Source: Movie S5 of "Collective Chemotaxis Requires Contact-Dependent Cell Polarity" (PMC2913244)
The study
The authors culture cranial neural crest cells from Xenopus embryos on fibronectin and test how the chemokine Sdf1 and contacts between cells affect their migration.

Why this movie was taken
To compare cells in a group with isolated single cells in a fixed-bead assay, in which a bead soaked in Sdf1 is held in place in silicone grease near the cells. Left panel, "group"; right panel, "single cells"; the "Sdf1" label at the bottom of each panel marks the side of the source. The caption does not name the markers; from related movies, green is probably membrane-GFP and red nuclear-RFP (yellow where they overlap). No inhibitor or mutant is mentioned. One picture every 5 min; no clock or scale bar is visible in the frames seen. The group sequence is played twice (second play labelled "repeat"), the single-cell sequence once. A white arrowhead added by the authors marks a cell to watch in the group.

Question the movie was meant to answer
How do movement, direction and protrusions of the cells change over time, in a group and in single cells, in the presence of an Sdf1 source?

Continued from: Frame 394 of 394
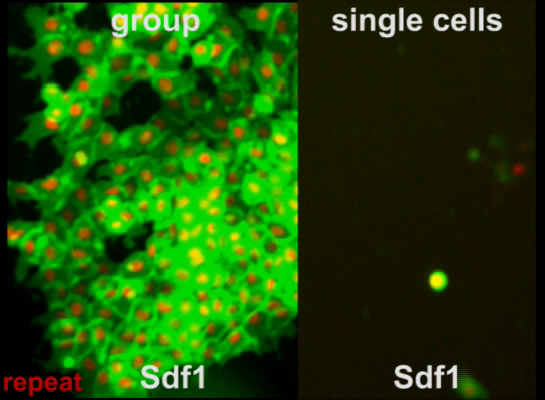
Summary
Cranial neural crest cells crawl on fibronectin by building lamellae that turn over quickly. In other work, contact inhibition directs these lamellae into free space and Sdf1, through Cxcr4, stabilises protrusions (PMC3272547). Both panels show a new picture every six frames, so six frames stand for about 5 min: the group's first play covers about 2.7 h and the lone cells about 5.4 h.

After a held opening picture, the group starts as a dense cluster (frame 1). It advances about one nuclear diameter per picture while front lamellae extend and withdraw, and front and central nuclei move together (frames 49-145). The front nuclei near the view limit by about frame 163. The rear, lagging, opens into a network of linked cells (frames 163-193). Several cells divide on the way. The replay, from about frame 198, adds no independent sample, and its picture is held at frames 240-281.

The clearest lone cell gains ground early, with sideways swings (frames 12-145). It then rounds up, loses its protrusions for nearly an hour, slips back and repolarises sideways (frames 150-280). Late runs with one sideways spell bring it to the source side (frames 282-394). The round cell stays inert.

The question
The movie answers it partly. Speed is alike: both kinds of cell cover about one nuclear diameter per picture. Direction differs: nearly all of the group's movement points at Sdf1, against under half of the lone cell's path, so the group's net approach is about twice as fast. The lone cell builds lamellae, spindles and tails but repeatedly re-aims them (frames 97-163, 280, 348). A second lone cell near the source moves sideways or away (frames 181-330). So contacts appear to improve persistence rather than permit motility. Translocation of the central mass argues against dispersal alone: in a companion movie an Sdf1-free explant spreads while its centre stays nearly in place, whereas a bead-exposed explant's centre moves to the bead. For the single, well-tracked lone cell, weak attraction and random walking cannot be separated. In other work groups respond better than single cells (PMC3272547), and rear actomyosin contraction also drives crest clusters (PMC12822358), which this movie cannot show.

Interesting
1. Losing protrusions costs a group cell little but a lone cell much. The arrowed border cell lacks a lamella for some 20-30 min, keeps pace and rebuilds it facing Sdf1 (frames 49-73, 282-306). The arrowed lone cell stays smooth for nearly an hour, makes no net headway, then repolarises sideways (frames 168-280). Neighbours may carry and re-set a collapsed cell. The difference is clear but rests on one cell each. Test: collapse protrusions locally with light in group and lone cells, with and without N-cadherin block.

2. A front cell pauses for one picture as it rounds, then keeps pace to anaphase (frames 73-115, 306-348), whereas a rear-flank cell gains one diameter while undividing cells beside it gain about three (frames 145-163, 378-390). Neighbours may tow mitotic cells, more strongly at the front; mitotic cells elsewhere loosen from matrix and strengthen cell-cell adhesion (PMC10104879). The divisions are well supported, the towing only probable. Test: traction force microscopy, with laser cuts of contacts.

3. A flank hole opens as a cell beside it rounds for mitosis, narrows, then widens as cells ahead outpace the dividing cell (frames 145-163, 378-390). Rounding and unequal traction may both loosen the group. The association is clear, causation uncertain. Test: faster imaging, with mitosis blocked.

